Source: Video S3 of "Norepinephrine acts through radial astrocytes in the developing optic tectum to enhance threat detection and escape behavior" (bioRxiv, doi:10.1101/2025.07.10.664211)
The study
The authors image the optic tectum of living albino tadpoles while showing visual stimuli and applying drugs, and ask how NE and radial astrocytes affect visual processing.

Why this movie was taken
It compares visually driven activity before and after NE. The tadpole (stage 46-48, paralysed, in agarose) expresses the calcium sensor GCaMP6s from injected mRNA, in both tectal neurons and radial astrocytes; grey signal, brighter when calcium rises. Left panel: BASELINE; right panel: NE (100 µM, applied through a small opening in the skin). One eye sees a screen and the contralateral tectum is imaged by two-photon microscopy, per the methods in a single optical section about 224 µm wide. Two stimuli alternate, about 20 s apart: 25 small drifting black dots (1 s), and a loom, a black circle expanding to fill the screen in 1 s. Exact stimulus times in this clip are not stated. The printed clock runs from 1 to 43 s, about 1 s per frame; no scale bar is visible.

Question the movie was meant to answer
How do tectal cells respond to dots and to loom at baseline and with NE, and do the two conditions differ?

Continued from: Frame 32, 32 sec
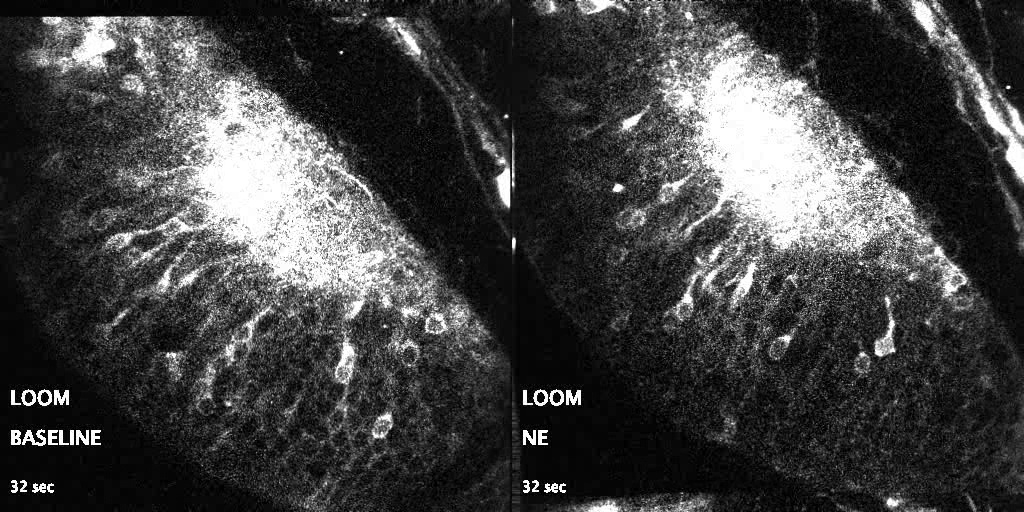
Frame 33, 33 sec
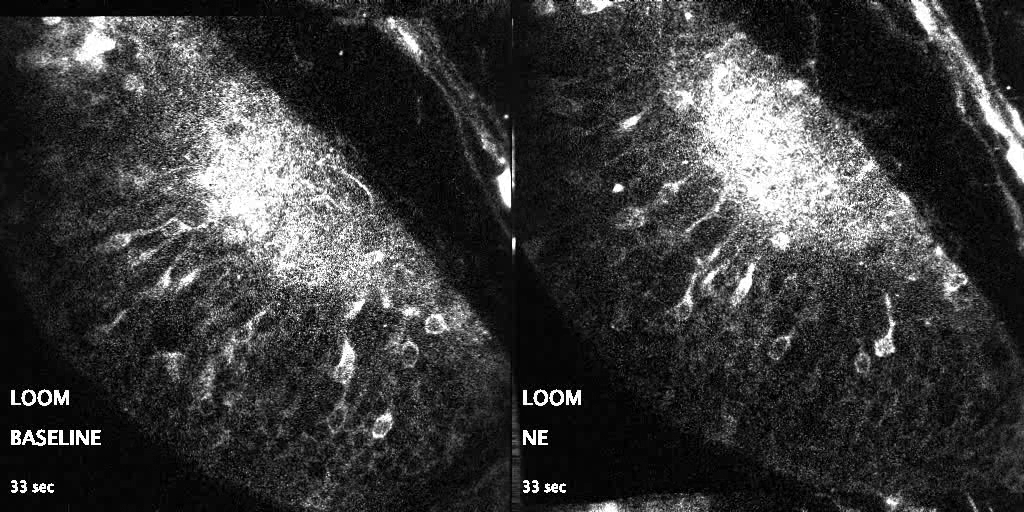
Both tecta are now clearing the calcium raised by the loom, neuropil first. At baseline, the saturated area of neuropil falls by more than half, leaving a bright core, and many of the fine dendrites fanning toward the deep layer fade. The far-end neuron, the deep soma and the brighter ring-shaped cell toward the pial side lose little or nothing, repeating the neuropil-first decay seen after the dots. Synaptic drive has probably waned, while strongly driven somata hold calcium longer.

With NE, the neuropil shrinks by about the same proportion in the same frame, and its core stays at least as bright as at baseline. Its loom response is therefore not cut short, although plane and expression could differ. The neuron with the long primary dendrite holds its calcium in both soma and dendrite. A compact round profile becomes distinct at the inner neuropil margin as the glare recedes; its signal is already falling, so it is probably a soma that responded with the others rather than late.

At baseline, the curved process beneath the pia is fading, so it carries calcium raised by the loom, while short branches nearby become clearer, probably by unmasking. Neither pia shows a coordinated endfoot rise yet.

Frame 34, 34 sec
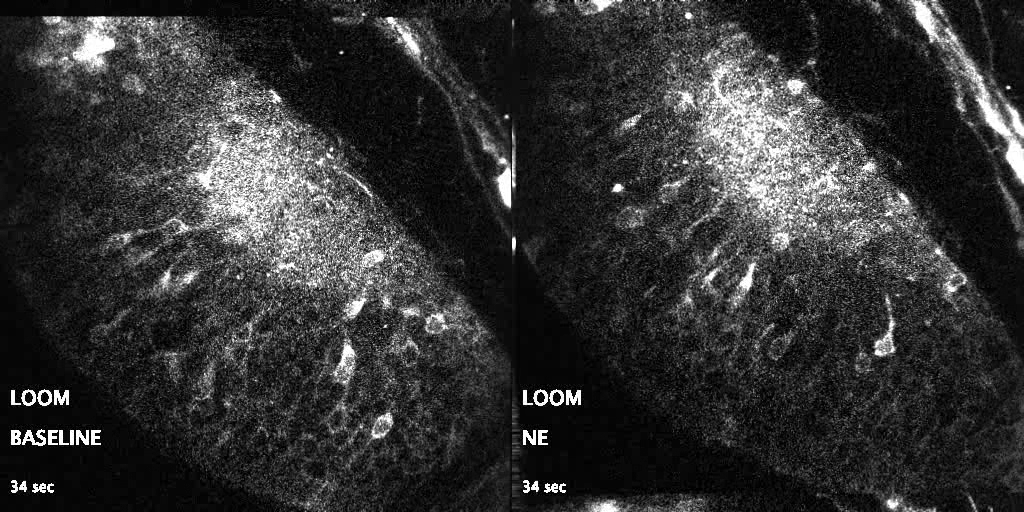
The neuropil in both tecta now makes its steepest drop, from partly saturated to a grainy, moderate signal, and the two decay in step. NE's response appeared a frame earlier, but it neither shortens nor prolongs the loom response in this trial. Several fine dendrites dim too, while the NE neuron with the long primary dendrite keeps its soma near its peak as its dendrite begins to fade, as expected if it fired strongly.

As the diffuse signal falls with NE, a curved process becomes distinct, probably by unmasking. The compact profile at the inner margin and a round profile at the pia, both dim before the loom, are also clear; they probably responded to it, and both are fading. A few pial patches stand out without rising together.

At baseline, most fine dendrites keep fading and the far-end and deep somata persist. The two persistently bright pial-side cells re-emerge from the glare without brightening. A single spot on the pia, dark until now, switches on within this frame. Its place and abrupt rise about 3 s after the loom response began suggest calcium rising in one astrocyte endfoot, though it stands alone and could be spontaneous.

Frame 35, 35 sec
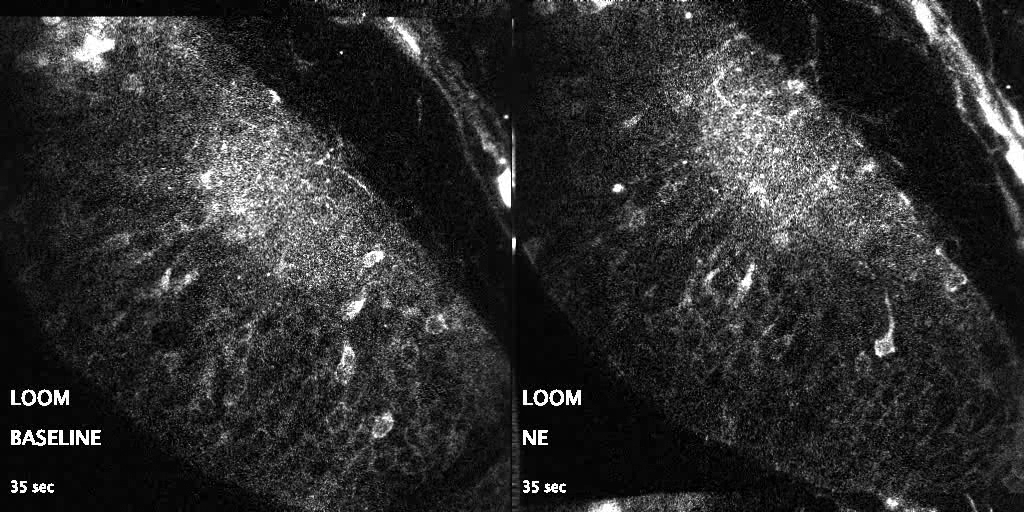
Both tecta keep clearing the loom-evoked calcium, and the neuropil signals fall together at a somewhat gentler pace. With NE, the neuropil dims again but stays above rest, its level and decay still resembling baseline's.

Individual cells still differ. With NE, the compact profile at the inner neuropil margin dims quickly, so it was probably carrying transient calcium. The round pial profile loses only as much as the glare around it. The neuron with the long primary dendrite and a slender profile below the neuropil remain bright, suggesting stronger firing or more sensor.

At baseline, the far-end and deep somata lose some signal, the ring-shaped cell toward the pial side loses more, and a process at the inner neuropil nearly vanishes. The two persistently bright pial-side cells hold, as they did through the dots.

The pial spot that switched on at baseline stays bright for a second frame while the neuropil beneath it dims, so it follows a slower course than the neurons, as an astrocyte endfoot would. It has not recruited its neighbours. Pial patches with NE persist without brightening together: about 5 s after the loom response began, no coordinated endfoot response has appeared in either tectum.

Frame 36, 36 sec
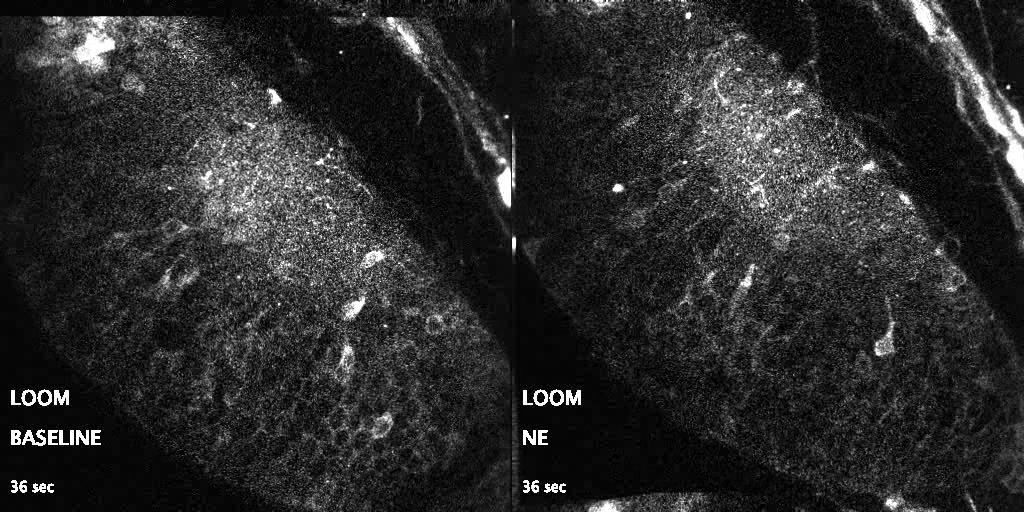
The loom response is now in its tail in both tecta, and with NE the fading synaptic signal uncovers local structure beneath it. The NE neuropil dims again, leaving puncta, short streaks and a sharply branched segment at its inner margin, the same one seen before and after the dots. These are probably astrocyte branches or dendritic segments, mostly unmasked rather than newly active. Two pial patches look slightly brighter while another dims, so there is still no coordinated endfoot response. The neuron with the long primary dendrite is recovering: since 33 s its dendrite has lost about 60% of its rise, while the soma has lost about a third.

At baseline, the neuropil loses a further third of its remaining rise, as it does with NE, and the deep soma and a pial-side ring lose signal, while the two persistently bright pial-side cells hold. The curved process beneath the pia has nearly faded, having declined steadily since 31 s, so it probably carried loom-evoked calcium in a neurite. The pial spot that switched on at 34 s stays at full brightness, which separates its slow signal from the neuronal decay around it.

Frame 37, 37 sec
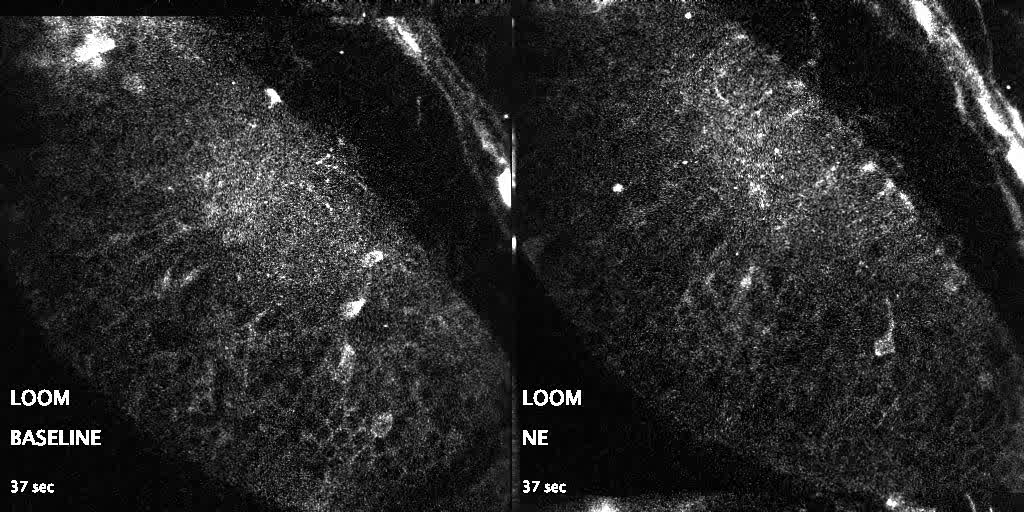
Both tecta keep returning toward rest, and strongly driven neurons are now recovering along with the neuropil. At baseline, the neuropil dims again, the deep ring-shaped soma loses contrast and the pial-side ring nearly merges with its surroundings. The two persistently bright pial-side cells largely hold, again suggesting high resting signal rather than loom-driven calcium. The single bright pial spot also holds.

With NE, the neuron with the long primary dendrite now dims in its soma too, and the slender profile below the neuropil shrinks, so even the strongest responders are clearing calcium. The ring-shaped profile fades, and the sharply branched segment stays much as it was.

Against this decline, the pia changes. A patch that had been dark since before the loom switches on within this frame, beside the patch that stays bright, and the large patch at one end of the pia regains brightness. Some of this could be glare receding, but the first patch had been dark in the quiet frames too, so its endfoot calcium is probably rising. This comes about 7 s after the loom response began, close to the 8 s lag seen after the dots; the rest of the pia does not follow.

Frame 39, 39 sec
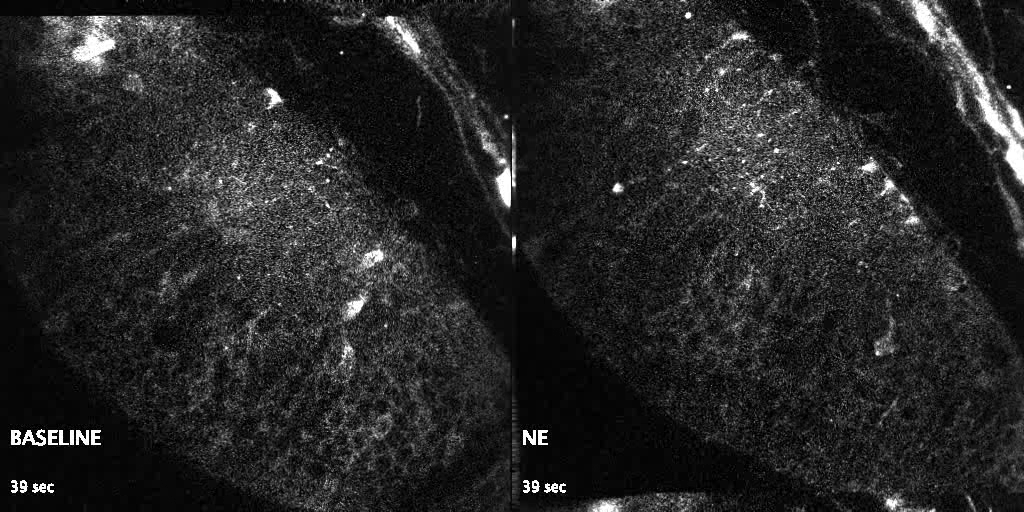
With NE, the neuronal response to the loom is ending while local signals, probably in radial astrocytes, grow at the pia. The neuron with the long primary dendrite dims further, and the slender profile below the neuropil is almost lost. Against this decline, the pial patch that switched on at 37 s stays bright and its neighbour farther along joins at 38-39 s, giving a short row, some with stubs pointing into the neuropil. Unmasking alone would not brighten them, so endfoot calcium is probably rising. The same patches lit in the same order at 18 s and 21-22 s, about 8 s after the dot response, which hints at a slow astrocyte response. But both were also active at 5-9 s, before the dot response, so the row may simply recur on its own, and much of the pia stays dim.

The branched segment at the inner neuropil is fully clear again as the last diffuse signal fades, so it is a steady structure rather than an event.

At baseline, the neuropil dims and the deep ring-shaped soma merges with its neighbours. Fine branches emerge, and the single pial spot lit since 34 s persists, but no row of neighbouring patches forms.

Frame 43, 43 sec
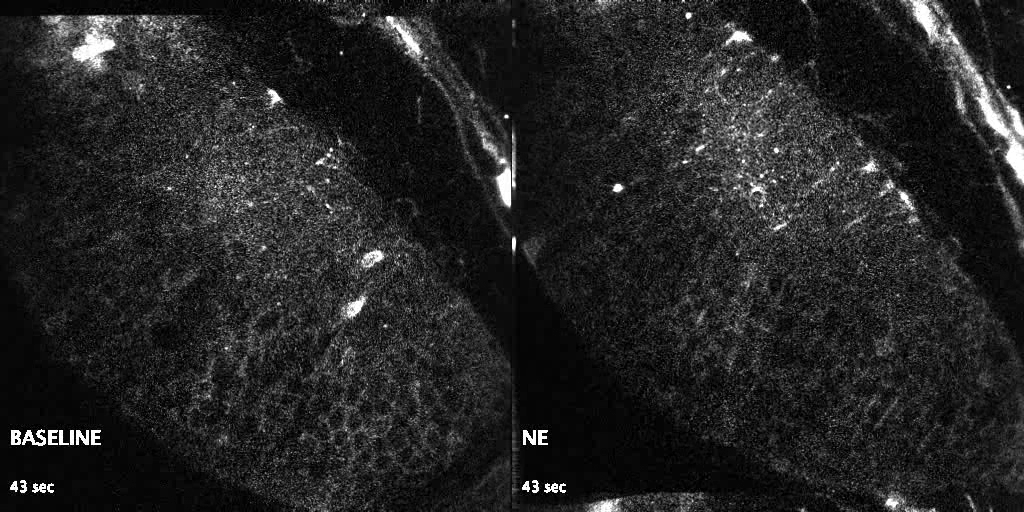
Neurons in both tecta finish recovering from the loom, while signals at the pia, probably in radial astrocyte endfeet, outlast them. The NE neuron with the long primary dendrite fades almost completely by 43 s. The short pial row lasts through 43 s, about 6 s after its first patch lit; the patch that joined last is already fading, a distant pial patch grows, and short streaks, many pointing toward the pia, remain in the neuropil. This persistence suits slow astrocyte calcium better than a neuronal tail. Similar activity followed the dots, but activity before any stimulus means NE alone could sustain it.

At baseline, the single pial spot is still at full brightness 9 s after it switched on, so long endfoot signals are not unique to NE; a row of them is. A branched process at the inner neuropil brightens at 40-41 s, then fades, probably a spontaneous event in a dendrite. A soma beside the two persistently bright cells flares briefly at 39-40 s and has mostly cleared by 43 s; those two barely change.

Across this pair of trials, loom outdrove dots in both conditions; with NE the dot response was weaker but the loom response was preserved. That suggests NE favours threat-like input, though one trial each in unmatched planes cannot establish it.

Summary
Retinal axons excite tectal dendrites in the neuropil. Strong drive spreads to neuronal somata in the deeper layer, while radial astrocytes span the tissue to endfeet at the pia [PMC5548361]. GCaMP6s reports calcium in both cell types. Both tecta began quiet, apart from scattered spontaneous events. After the DOTS label (7 s), neuropil calcium rose at 10 s in both. At 11 s the baseline neuropil surged and several neurons lit up with their primary dendrites, whereas with NE the rise was smaller and somata barely joined. Both had largely recovered by 16-21 s. A deep baseline neuron active at 3-5 and 8-10 s fired again in a brief, probably spontaneous bout at 26-27 s. The loom then drove the neuropil to saturation, from 30 s with NE and 31 s at baseline, recruiting many dendrites and somata in both. Neuropil calcium fell first and in step in the two conditions, while strongly driven somata lasted several seconds longer. By 43 s neuronal activity had mostly subsided, while a row of pial patches with NE and one pial spot at baseline, probably astrocytic, remained bright.

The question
The movie answers partly. At baseline, dots evoke a clear neuropil and somatic response (11-13 s), and loom evokes one at least twice as large (31-34 s). With NE, the neuropil rise to dots peaks at about 60% of baseline's with few somata (10-13 s), but the loom response is strong (30-34 s), resembling baseline in strength and decay. The conditions therefore differ mainly for dots. Poorer expression or a less responsive plane should weaken both stimuli, so it does not easily explain this selectivity, although saturation could hide a smaller loom peak. With one trial per stimulus, variation between trials and fixed stimulus order remain alternatives. Response onsets 20-21 s apart match the stimulus spacing, so the DOTS label probably came early. The movie cannot show whether NE acts through astrocytes.

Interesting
1. With NE, neighbouring pial patches light in order from 18 to 24 s, at about 7 µm/s, and the first two do so again at 37-39 s. Calcium may spread between endfeet, perhaps with a visual component delayed 7-8 s. Confidence is moderate for the order, low for the visual link: the same patches were active before the dot response, and in a companion recording without visual stimuli pial activity also rises with NE. In zebrafish, NE raises astroglial calcium through α1-adrenergic receptors [PMC12265949]. Test with astrocyte-restricted GCaMP, randomised stimuli, and adrenergic or gap-junction blockers.

2. At baseline, the deep ring-shaped neuron bright at 13 s barely rises to the loom, while other deep somata bright at 34 s hardly rose to dots. Dots and loom may recruit partly different neurons. Confidence is low to moderate: the image is steady, but responses may vary between trials. Test with repeated, randomised stimuli and volumetric imaging.

3. With NE, the neuron with the long primary dendrite is bright at 34 s but only faint at 13 s; its dot response is about a fifth of its loom response. NE may keep it below spike threshold for dots; equally, it may always prefer loom. Confidence is moderate for the difference, low for NE's role. Test by recording the same cell before and after NE, with whole-cell measurement of synaptic input and spiking.

